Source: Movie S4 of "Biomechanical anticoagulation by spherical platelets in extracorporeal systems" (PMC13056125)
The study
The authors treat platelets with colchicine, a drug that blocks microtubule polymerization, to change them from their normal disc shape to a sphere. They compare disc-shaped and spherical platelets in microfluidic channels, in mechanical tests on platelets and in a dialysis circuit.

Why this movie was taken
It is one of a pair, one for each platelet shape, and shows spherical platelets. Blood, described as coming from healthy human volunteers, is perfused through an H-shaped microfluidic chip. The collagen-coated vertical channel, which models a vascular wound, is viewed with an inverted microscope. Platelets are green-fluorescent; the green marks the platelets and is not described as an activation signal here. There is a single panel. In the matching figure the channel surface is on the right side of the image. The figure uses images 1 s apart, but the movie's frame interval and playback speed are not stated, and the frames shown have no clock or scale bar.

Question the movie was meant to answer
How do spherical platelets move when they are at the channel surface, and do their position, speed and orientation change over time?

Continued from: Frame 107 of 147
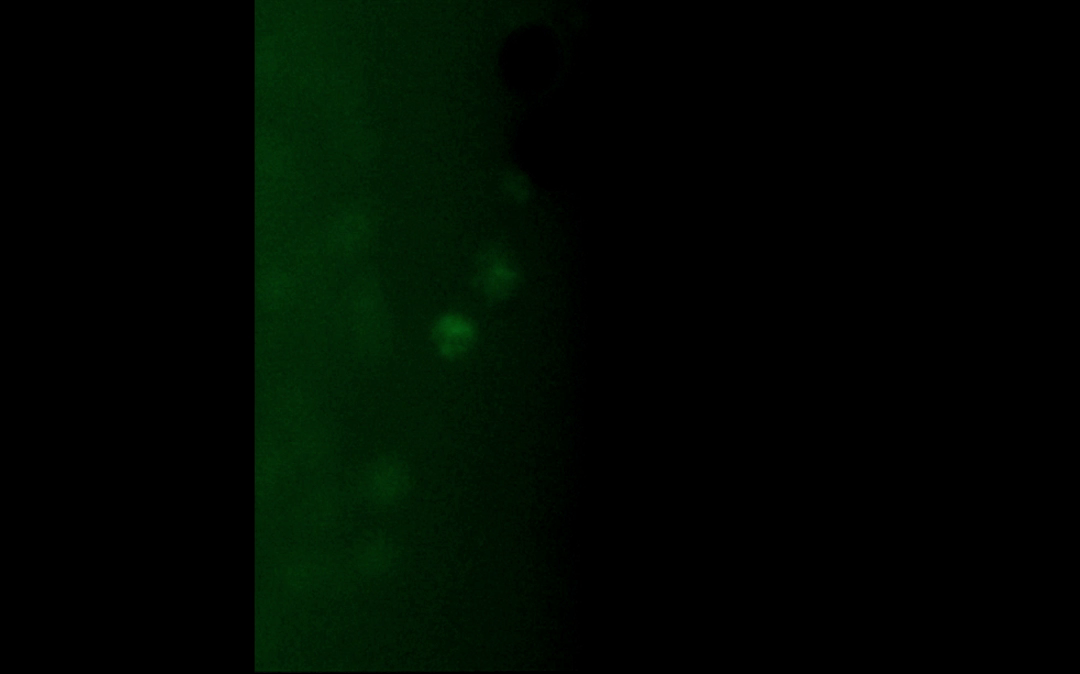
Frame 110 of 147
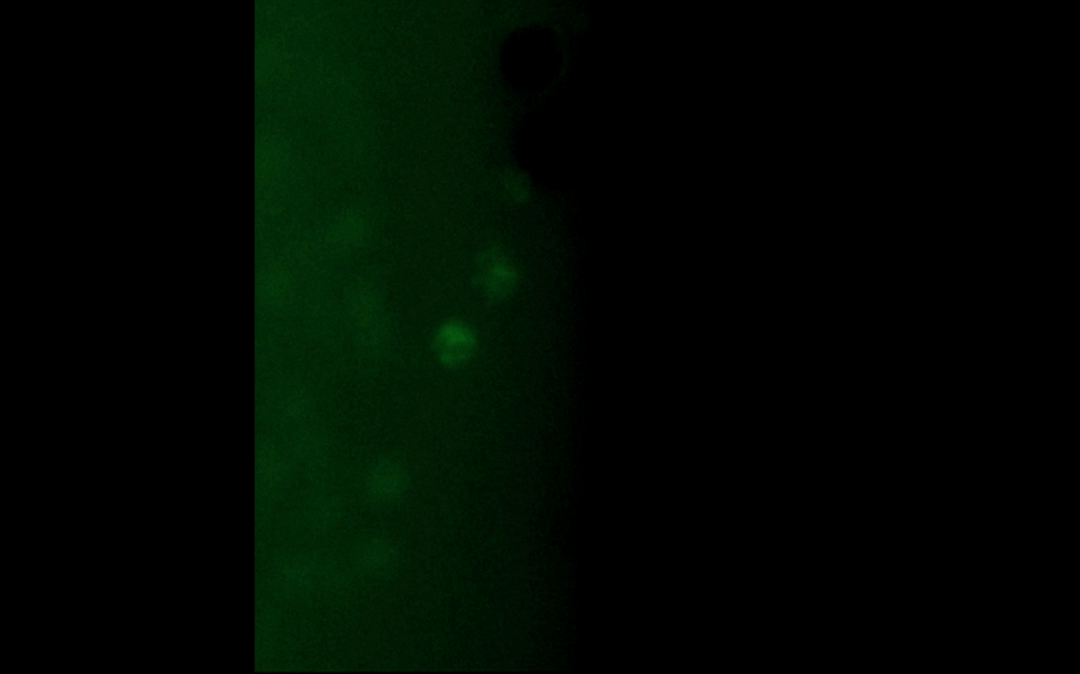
The travelling platelet keeps creeping downstream past its anchored neighbour, but its swing back toward the collagen has slowed. It shifts about a fifth of its width along the flow between two recorded images, with almost no wallward movement. Such a small step still suggests restraint; the stillness before it is one repeated image and adds no evidence.

The neighbour stays put, so the gap between the two widens again. This weakens the idea of a fixed-length link between them. A stretching membrane tether, as pulled from platelets under shear in other work, or intermittent contact with the channel floor or roof remains possible, but neither is visible.

The cell hardly turns: its bright core stays upstream while the dim downstream lobe broadens into a crescent and the outline becomes rounder. Rolling over this distance should turn it visibly, by about a fifteenth of a turn, and the pattern shows less than that, so this step looks more like sliding. The rounding fits a near-sphere tilting slightly or relaxing, or a small focus change. Wall attachment remains unproven.

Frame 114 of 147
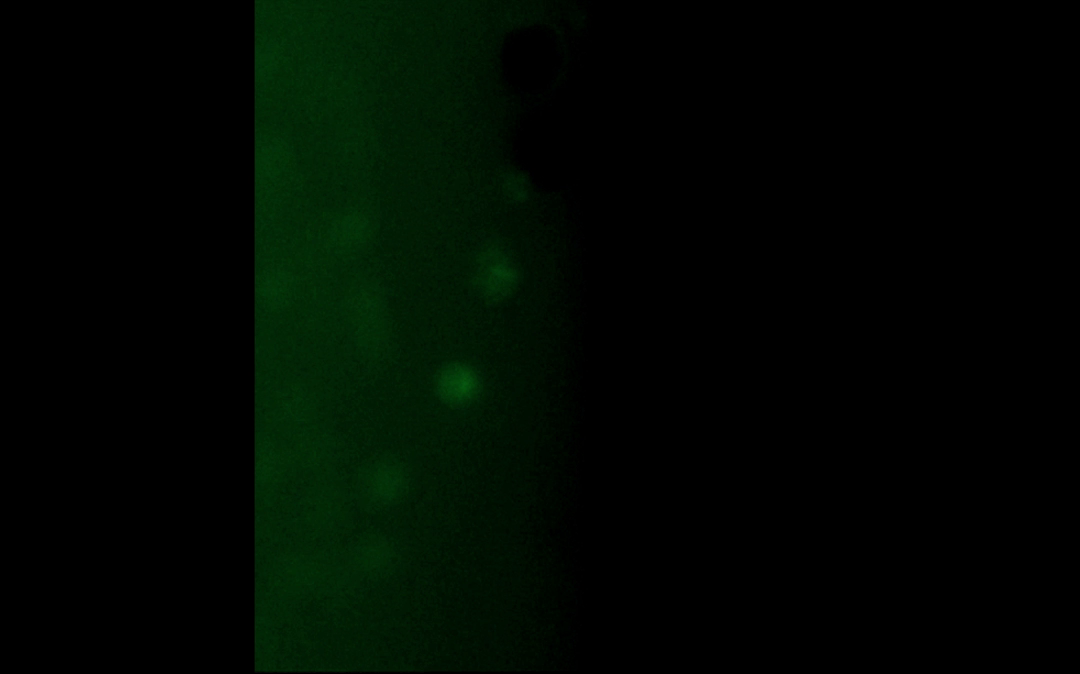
The travelling platelet slips free again and moves farther past its anchored neighbour. It moves nearly its own width downstream between one recorded image and the next, and only slightly toward the collagen. A restraint that gives way under drag would explain this, though faster flow or a push from an unlabelled red cell could too. The frames before the step repeat one image, so they do not show that it lingered. The neighbour stays put and the centre-to-centre distance grows by almost half, so a short link between them is now unlikely; only a long, stretchable tether could remain.

The two-part signal becomes a more even disc, its brightest region shifting from upstream to the wall side. Simple rolling along the side wall over this distance should carry that region toward the lumen and downstream instead, so the cell probably tilted out of the image plane, perhaps against the floor or roof, or refocused. The round outline still fits a near-sphere, but renewed collagen attachment remains unproven.

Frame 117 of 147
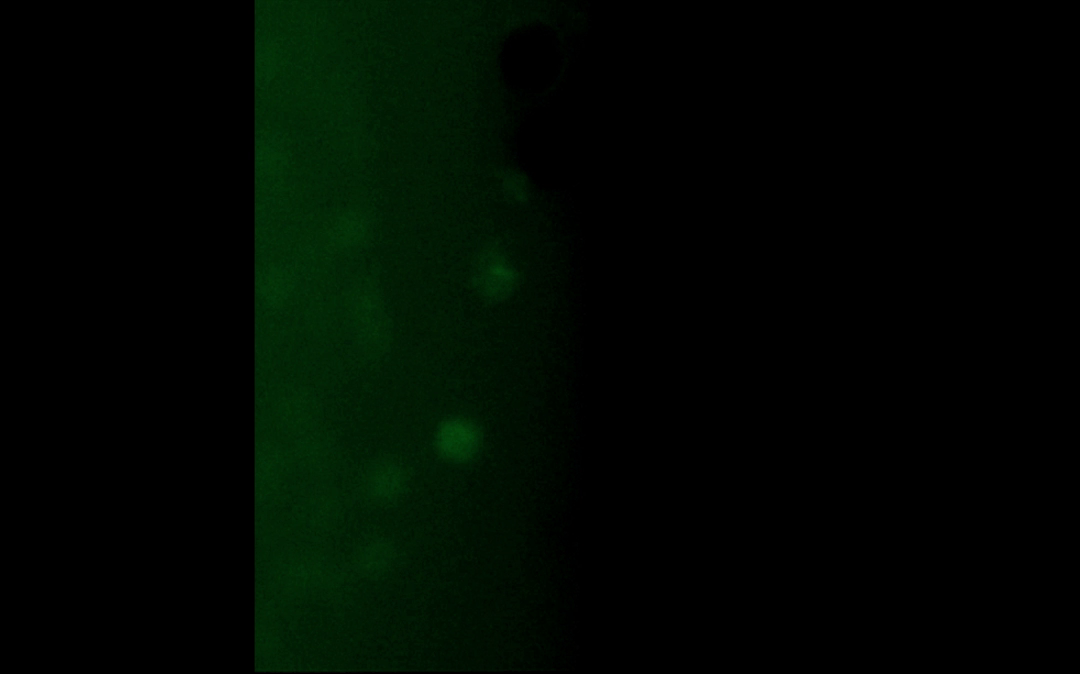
The travelling platelet breaks free again and slips straight downstream by about one and a quarter of its widths, keeping its distance from the collagen. Midway its signal becomes a dim, two-lobed bar, with one lobe at its old position and the other near its new one, before a single round cell reappears. Both lobes together carry about as much signal as the single cell, and the image has its own noise rather than a mixture of its neighbours', so one exposure has recorded the cell in both places; real stretching or division is unlikely. The signal is weaker between the lobes, so the cell lingered near its old place for a little over half the exposure, crossed quickly and lingered again. A restraint that failed followed by another that caught would do this, though no bond is visible. This is better evidence of true stop-and-go than the pauses, some of which are repeated images.

The neighbour stays put and their separation grows by nearly half again, making a tether between them still less likely. Brief contacts with the floor or roof remain possible.

The signal is now more even, so no rotation can be read, but the recovered round outline fits a near-sphere. The return to the wall has stalled.

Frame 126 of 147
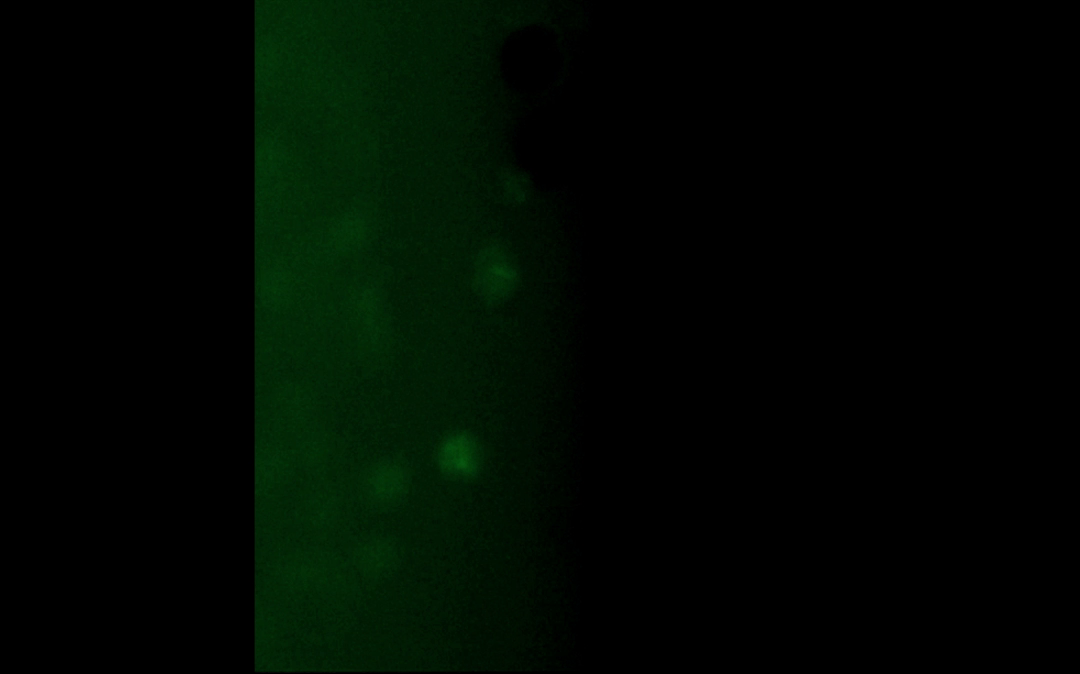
The travelling platelet is caught again after its large slip. It creeps about a third of its width downstream in several small steps that shrink to almost nothing, with almost no shift toward the collagen. Having slipped more than its own width just before, it is unlikely to be drifting freely in steady flow. A new brief contact probably holds it, but neither the bond nor the surface it touches is visible.

Its even signal becomes lopsided as creeping starts, with a bright patch at the downstream, wall-facing edge and a notch on the wall side. The patch then spreads toward the centre. Movement across the cell's face suggests rotation partly out of the image plane, as rolling on the floor or roof could produce, though refocusing or denting under drag could look similar. The outline stays roughly round.

The anchored neighbour and the dim lumen platelets hold their places, even as the traveller comes nearly level with one of them, so nothing shows it joining them.

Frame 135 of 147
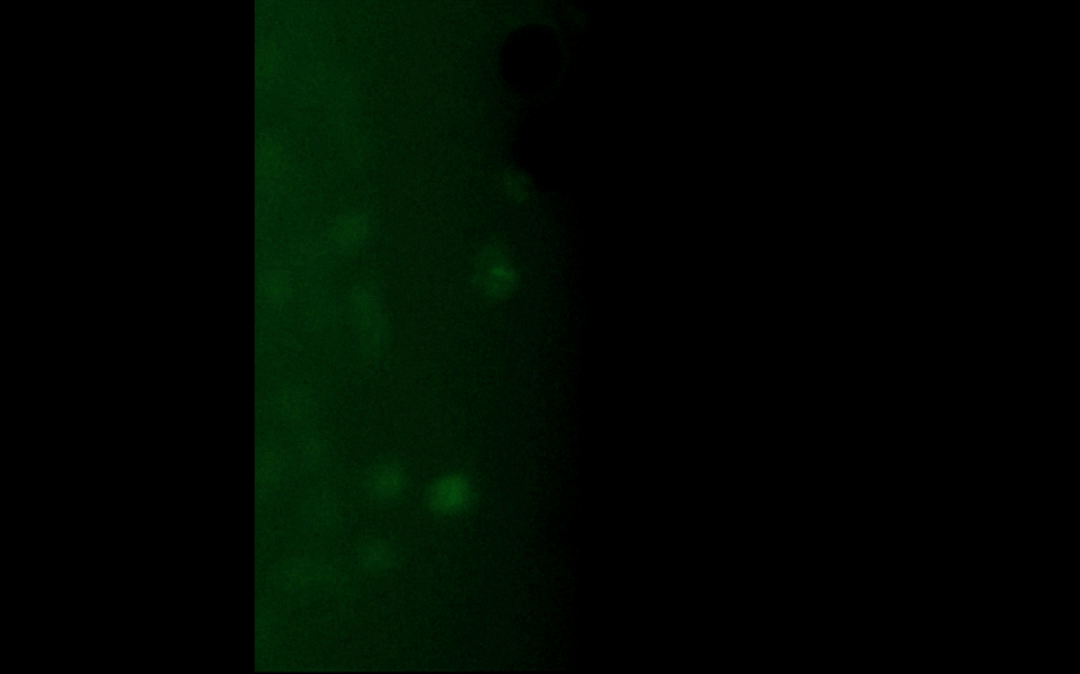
The travelling platelet lets go again, and its path now bends away from the collagen instead of back toward it. It holds still across two distinct images, then creeps about a quarter of its width downstream in small, uneven shifts. A larger step follows between one recorded image and the next, about two-thirds of its width downstream and a fifth toward the lumen. Stepwise slipping this far from the side wall still suggests brief contacts breaking, probably on the floor or roof, although none is visible. The earlier wallward drift now looks like a passing deflection around the neighbour, not recapture by collagen.

The cell's signal changes from lopsided to round and fairly even, then elongates crosswise, with its bright core on the wall side and a dim taper toward the lumen. It probably turned, but slight deformation, motion blur or refocusing could contribute, so this does not establish a perfect sphere.

It passes the dim lumen platelet without visibly joining it. That platelet and the wall-side neighbour both stay put.

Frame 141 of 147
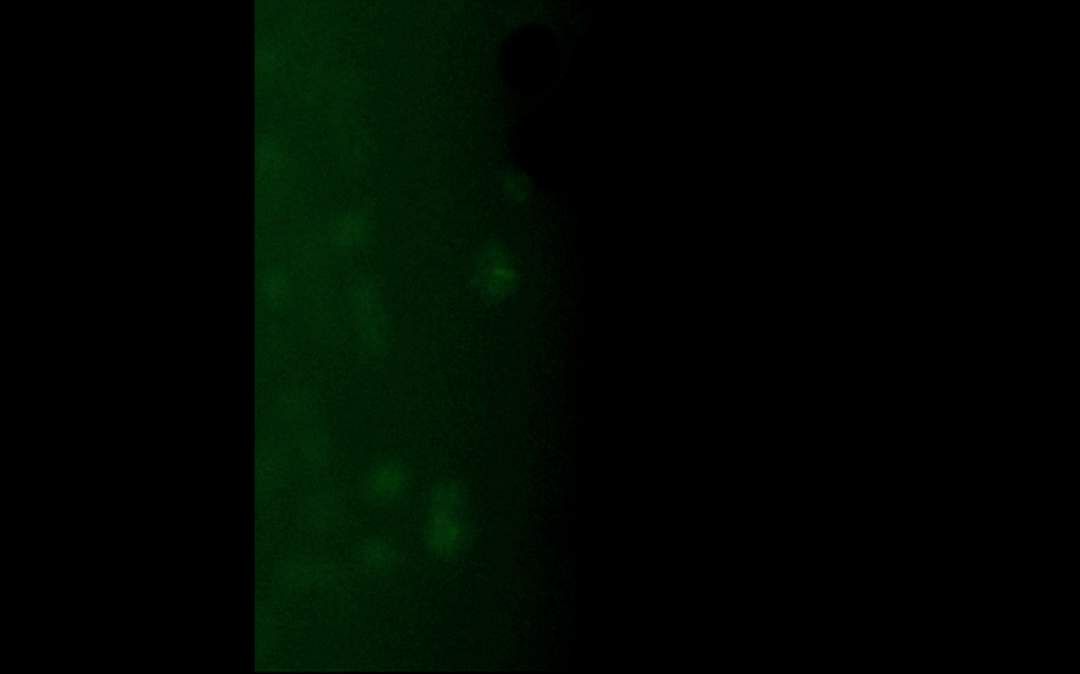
The travelling platelet is held briefly, then slips again. Beside the dim lumen platelet it shifts less than a tenth of its width downstream between two distinct images, before its signal suddenly spreads into two lobes along the flow. One lobe sits at the old position and the other almost a full width downstream.

Both lobes are dimmer than the single cell was, and together they carry about one cell's signal. The image has its own noise rather than its neighbours', so one exposure caught the cell in both places; stretching or division is unlikely. The brighter downstream lobe means that the cell spent more of the exposure there, about three-fifths, so a new contact may have caught or slowed it. This second doubled image supports repeated release and capture, probably on the floor or roof, though no bond is visible.

During the pause, the signal becomes blockier with a faint central cleft, suggesting slight turning or refocusing. The slip is nearly straight, so the bend away from collagen does not clearly continue. The anchored neighbour and the dim lumen platelets stay put.

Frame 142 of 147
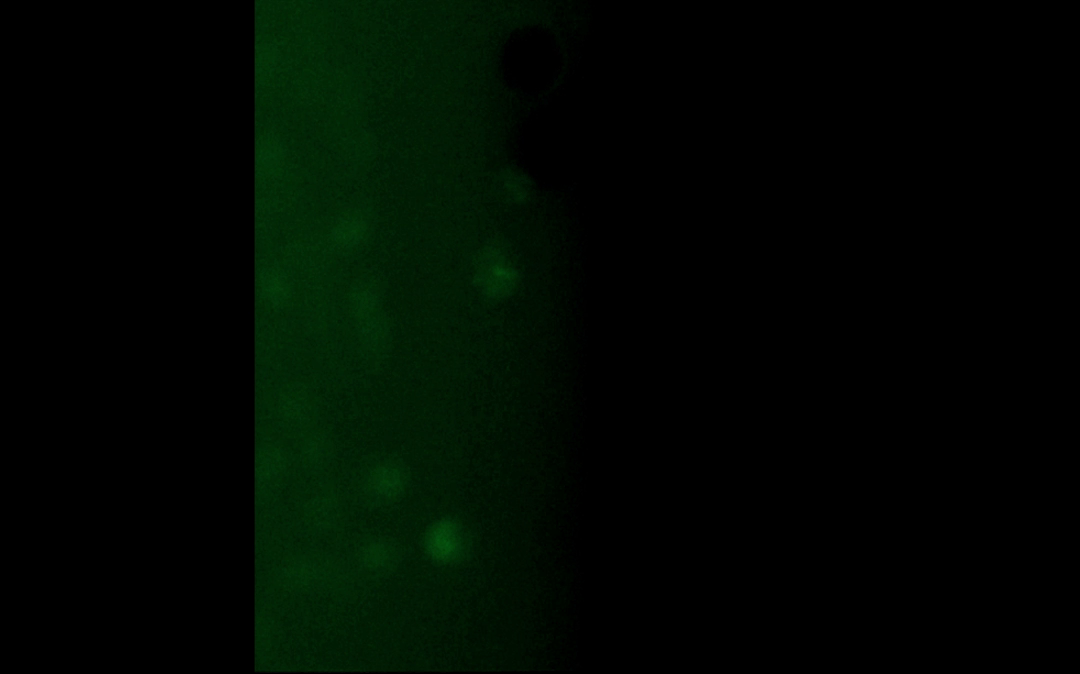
The travelling platelet has completed its slip as one intact cell. The two dim lobes are replaced by a single, brighter round signal, and nothing remains at the old position. This supports reading the doubled image as one cell recorded in two places, and argues against division or a long, stretched body.

The platelet now sits about a quarter of its width beyond the downstream lobe, making the whole slip slightly more than one cell width, with almost no shift toward or away from the collagen. That extra advance means the cell had not fully stopped where the lobe appeared, so a new contact may be slowing it rather than holding it firmly; one frame cannot show whether it is now caught.

The core is bright and nearly central in a round outline, which fits a near-sphere but gives no readable rotation. The anchored neighbour and the dim lumen platelets hold their places, so the slip was not a shift of the whole field.

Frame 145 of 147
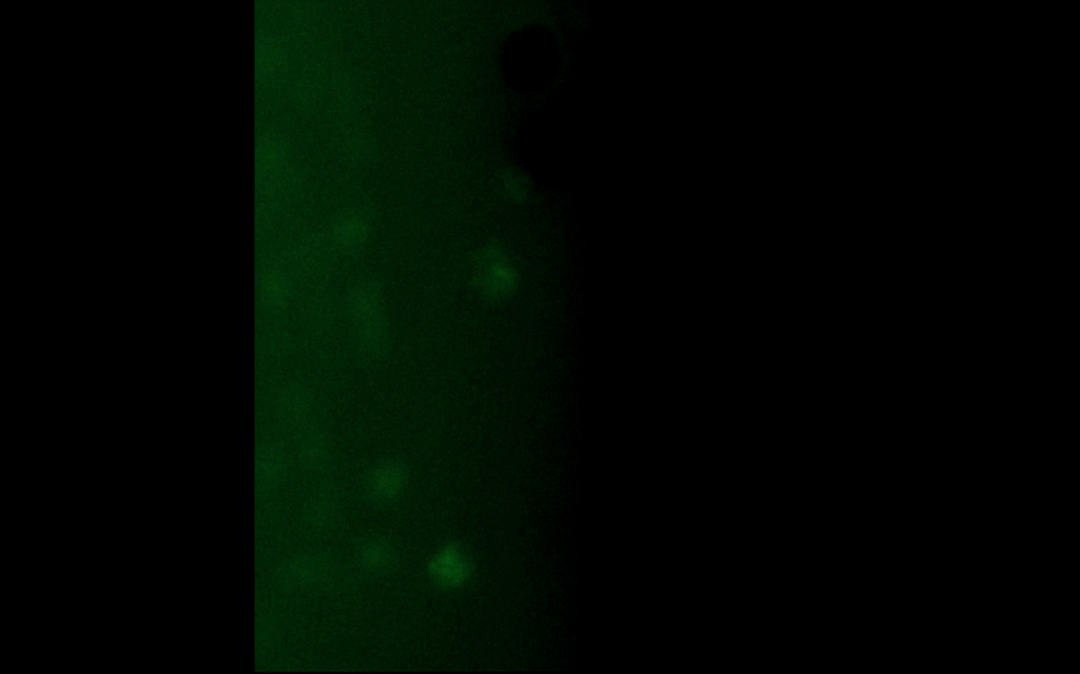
The travelling platelet slips again, so its last slip did not end in firm capture. Between one recorded image and the next it moves a little over half its width downstream and about an eighth of its width toward the collagen. The frames before this step repeat one image, so they do not show a pause, although the cell is sharp on both sides of the step rather than smeared. The step is smaller than the previous one, as expected if a weak contact held only briefly or slowed the cell. Uneven near-wall flow or red-cell pushes could do the same.

The even signal becomes angular, tapering upstream, with a small lobe on the lumen side and a shallow notch between them. An unevenly labelled cell has probably turned to show another face, though denting under drag or refocusing is possible, and the turning direction cannot be read. Blurred, round views may therefore have overstated how smooth this near-sphere is.

The cell passes a second dim lumen platelet without visibly joining it. That platelet and the anchored neighbour stay put, and the small wallward shift does not establish a return to collagen.

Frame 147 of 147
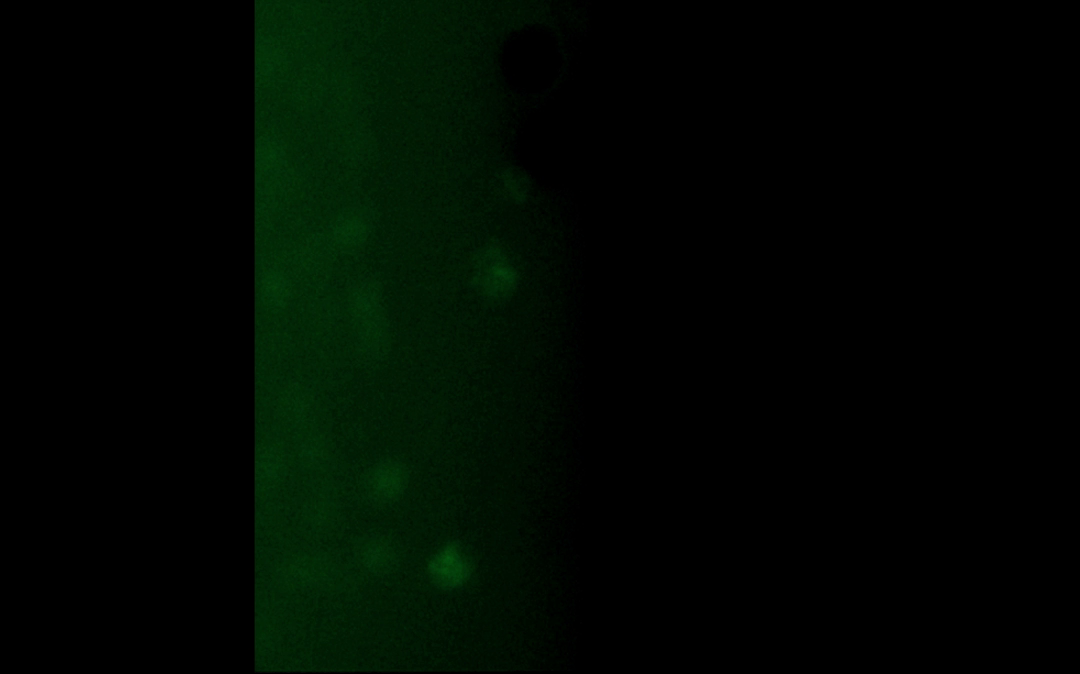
The travelling platelet is shown just past the second dim lumen platelet, with the same upstream taper and small notch on its lumen side. These last frames repeat a single image, so its stillness says nothing about whether a new contact holds it, and the unchanged neighbours add no information either.

The movie therefore ends with two different outcomes. One platelet stayed at the collagen side wall, neither displaced nor visibly turned by its neighbour's passage. The other rolled and pivoted along the wall, turning mainly in the sense that near-wall shear should drive, then passed its neighbour and travelled on in larger steps, ending only about a third of its width farther into the lumen than it began. Its position and orientation clearly changed, and its advance was uneven, with two single exposures catching it in two places at once. True speeds remain unknown. The bonds behind release and capture, and the floor or roof contact I proposed, are still inferences, and two cells cannot show how much of this behaviour comes from being spherical.

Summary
Platelets migrate to the vessel edge, where, in other work, GPIb–von Willebrand factor bonds slow them (PMC5021522) and collagen receptors and integrins make adhesion firm. Colchicine should round them by removing microtubule support. Here, one platelet stayed near the collagen side wall throughout, probably anchored, moving only with the drifting field. The other advanced about three widths in frames 1–87, rolling and pivoting. It then jumped around its neighbour (frames 87–92), probably deflected by it, and travelled between eight and nine widths further by frame 147, with a net shift toward the lumen of about a third of its width. Its mean advance rose nearly fourfold after frame 87, whether counted per frame or per distinct image. Only 65 of the 147 frames are distinct images, so many apparent pauses are repeats, but two single exposures (115 and 141) caught the cell in two places. It therefore hops, and release and capture of weak contacts is likely, though no bond is visible. With no stated frame interval, real speeds and times are unknown.

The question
The movie answers partly. Position changes clearly: the traveller advances along the wall (1–87), swings lumenward around its neighbour (87–92), shifts part of the way back by 117, then continues downstream with small sideways shifts to 147. Speed varies between distinct images, with jumps at 87–92, 113–117, 134–135 and 140–145 and slower creep between, for example at 94–107 and 120–134, but the missing interval prevents measurement. Orientation changes: over frames 1–86 the internal pattern turns mostly in one sense, from wall side to upstream to lumen, as near-wall shear should drive, probably between one and two turns. The views at 39–52 return in order at 76–86, about one full turn in one and a quarter widths. Rolling without slip would need about three widths, so the cell rolls while something holds it back. Turning cannot be followed reliably after about 110. The neighbour neither moves nor visibly turns. In the companion disc movie, elongated platelets slide along the wall with their long axis near the flow and pile into a growing cluster; here none visibly joins. One movie of each cannot prove that shape is the cause.

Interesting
1. Dim signals in the lumen look like new arrivals but were present from the start as broad blurs at the same places, and they sharpen steadily along with the wall object and anchored platelet. The focus probably shifted toward platelets already attached to the floor or roof. Confidence is moderate to high that they did not settle during the movie. Repeated z-stacks with a fixed fluorescent reference would show which surface holds them.

2. The traveller speeds up after passing its neighbour, yet still stops and slips, and the neighbour is undisturbed. An adherent platelet may dislodge a weakly held one without recruiting it. Confidence is moderate for the detour, low for the cause. High-speed imaging of many encounters, with GPIb or αIIbβ3 blocked, would test this.

3. The traveller spins faster than it advances in frames 39–86. A short tether that lets the cell turn but not travel would do this; residual asymmetry or blur enlarging its apparent width could exaggerate it. Confidence is moderate for the turn, low for the tether. Three-dimensional imaging with membrane and tubulin labels, compared with untreated discs, would distinguish these.

